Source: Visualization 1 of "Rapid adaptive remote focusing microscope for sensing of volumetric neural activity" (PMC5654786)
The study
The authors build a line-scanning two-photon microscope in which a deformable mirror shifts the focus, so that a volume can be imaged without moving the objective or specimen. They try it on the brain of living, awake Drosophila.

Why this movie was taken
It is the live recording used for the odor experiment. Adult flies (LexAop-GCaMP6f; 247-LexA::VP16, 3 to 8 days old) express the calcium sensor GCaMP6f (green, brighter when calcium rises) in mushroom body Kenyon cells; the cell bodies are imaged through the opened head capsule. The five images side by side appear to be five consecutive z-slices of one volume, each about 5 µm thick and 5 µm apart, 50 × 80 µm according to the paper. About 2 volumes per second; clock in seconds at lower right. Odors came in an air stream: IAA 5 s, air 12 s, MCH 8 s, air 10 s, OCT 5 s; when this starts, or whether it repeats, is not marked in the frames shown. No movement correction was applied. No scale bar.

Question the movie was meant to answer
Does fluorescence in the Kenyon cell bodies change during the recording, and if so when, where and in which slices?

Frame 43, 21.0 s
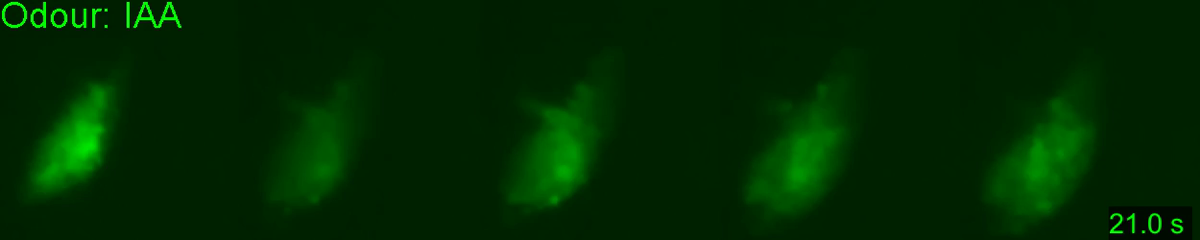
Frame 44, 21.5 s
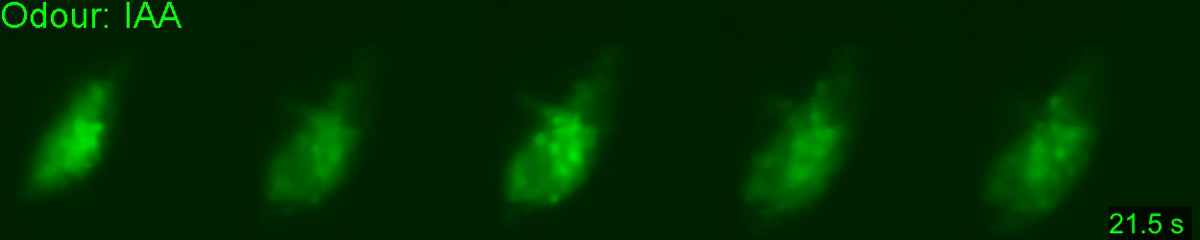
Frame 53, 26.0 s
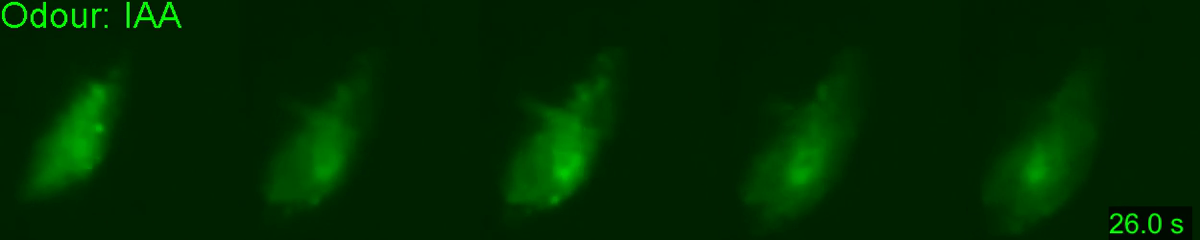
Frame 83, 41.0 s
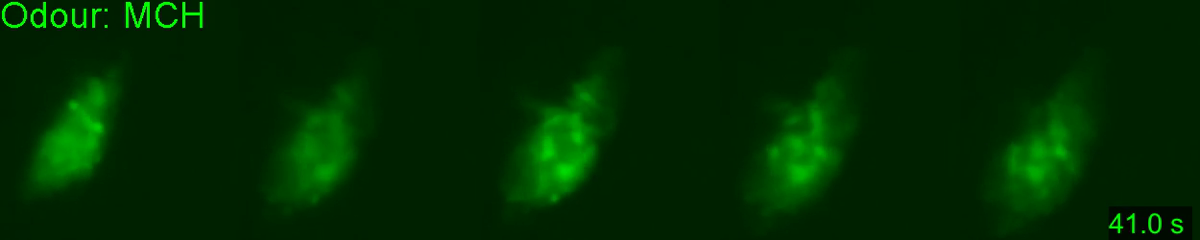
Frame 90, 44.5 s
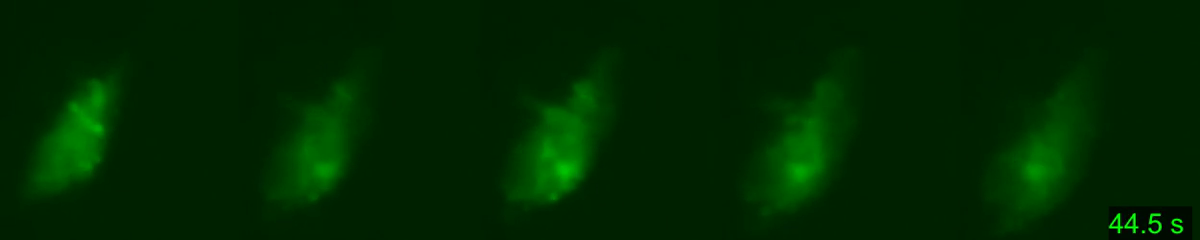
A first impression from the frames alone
Odor-driven cells form contiguous territories rather than a scattered set. Seen: OCT twice lights a band along one flank and leaves the opposite side dim (52.0, 110.5 s), while MCH twice lights patches around a dim core, including the opposite side (41.0, 100.0 s). Established: Kenyon cell inputs are largely unstructured, so active somata are expected to be scattered, although somata are grouped by clone and subtype. Inference: a clonal, subtype or neurite-bundle domain may respond more strongly to OCT and IAA, or local inhibition may differ between flanks. Blur merging a few neighbouring active cells could imitate a band, and this is one hemisphere of one fly.

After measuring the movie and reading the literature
Odor patches among fly memory-centre cell bodies
In one fly, three smells light repeatable patches among the mushroom body cell bodies, and some patches are wider than a simple model of randomly scattered cells plus blur predicts, but extra blur or unseen nerve fibres could explain this, and the paper's own figure already maps the patches.

The deciding test, resolved cell bodies compared with shuffled neighbours in several flies, cannot be run on this movie. What follows is one hemisphere of one fly.

Kenyon cells are thought to sample odor input largely at random, so active cell bodies should be scattered. The first reader saw contiguous territories.

The patterns are real: in 15 of 15 odor-and-slice pairs the two presentations match at r 0.93-0.99, and odor-free differences do not. In Visualization 2, 23 of 23 responses match the odor expected from their order, of which 18 are not the Visualization 1 footage. MCH makes a ring round a dim core in slice 3. OCT lights a central-to-right patch, not a flank: its profile falls at both edges and is nearly symmetric in slice 4. A lower-left corner prefers IAA in slices 2-5, but not slice 1, and an MCH patch is as large. Slices 2 and 3 are nearly the same image, so depth agreement is weaker than it looks.

Are the patches wider than scattered cells under blur? The answer is mixed. In random mosaics matched for fine grain, the real OCT-MCH field is wider in 10 of 12 comparisons and IAA-OCT in 9 of 12, but IAA-MCH in only 1 of 12. The largest IAA region beats the null in 8 of 12, MCH in 2, OCT in none. With stronger blur the MCH contrasts fall within the null, but that blur makes the grain too coarse. Blur was assumed, p values are uncorrected and slices overlap. So a modest excess of local similarity is measured; its cause is not. Broader scatter, neurites or neuropil, and genuine shared tuning all remain.

The paper plots these regions in Fig. 6d-f: the IAA corner, MCH patch, OCT-and-IAA patch and a post-odor region. Its text calls them cell groups and does not test contiguity. The dim core's brightening at OCT offset, in 2 of 2 trials, is probably related to its post-odor component. Spatial odor patterns among Kenyon cell bodies have been claimed and disputed in earlier work that I know only through a citing paper.

I conclude that the observation is partly right and the interpretation partly supported: patches yes, an OCT flank no, clones or inhibition untested. I give about 40% to chance neighbours with broader blur, 35% to shared tuning, 20% to mixed compartments. These odds are inference.

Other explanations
(1) True local similarity of tuning (clone, subtype or shared input): about 35%. For: the a check counts above (10/12, 9/12; IAA region 8/12); IAA corner repeats in slices 2-5; clustered projection neuron boutons may make input non-random. Against: IAA-MCH width 1/12, MCH region 2/12, OCT region 0/12; IAA corner not found in slice 1. Clone and subtype untested: no marker.
(2) Mixed compartments, neurite bundles or calyx neuropil in the bright centre widening the field: about 20%. For: bright resting focus low in slices 2-5; every transverse bin of slice 3 responds to every odor, dF/F at least about 0.26. Against: soma-sized spots visible. Untested: no compartment marker.
(3) Local APL inhibition as main cause: under 5%. Neuropil inhibition is known to be local; untested here. The core's OCT-offset rise would fit release or off-responding cells.
(4) Movement, drift, saturation, display: under 2%; 15 of 15 odor-locked repeats against unmatched controls.

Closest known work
Nearest opened: PMC5654786 (source, opened), same data, maps the cell groups in Fig. 6; does not compare them with random scatter. What is left as new is only that comparison, in one fly.
PMC12124391 (opened, passages): spatial arrangement supports preferential PN-cluster to KC-class wiring; cites Wang et al. 2004 for consistent spatial KC patterns and tuning in soma areas across individuals, and Murthy 2008 against stereotypy. Those two were not opened, and Wang 2004 may already hold the main claim.
PMC5960692 (opened, passages): odor-specific KC soma activity, on/off/prolonged classes; no soma-neighbour test in passages read.
PMC7188892 (opened, passages): about 500 KC somata per fly tracked, OCT and MCH; right resolution, no neighbour test in passages read.
PMC6063995 (opened, passages): PN bouton clustering may bias KC input; others report random sampling.
PMC8741211 (opened, passages): responding microglomeruli near each other with APL off; neuropil.
PMC7541083 (opened, passages): APL inhibition is local; neuropil.

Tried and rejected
My first draft said random cells plus blur explain most of it at 70%; the grain-matched null came out partly against that, so it is lowered to 40%. My first draft also called the IAA corner the one exception; the MCH patch is as large, though within the null in 10 of 12. Simple after-minus-late offset map found no rise; a peak-window version did. Slices 2 and 3 as separate planes: rejected. Visualization 2 as a second fly: rejected. OCT as a band on one flank: rejected.

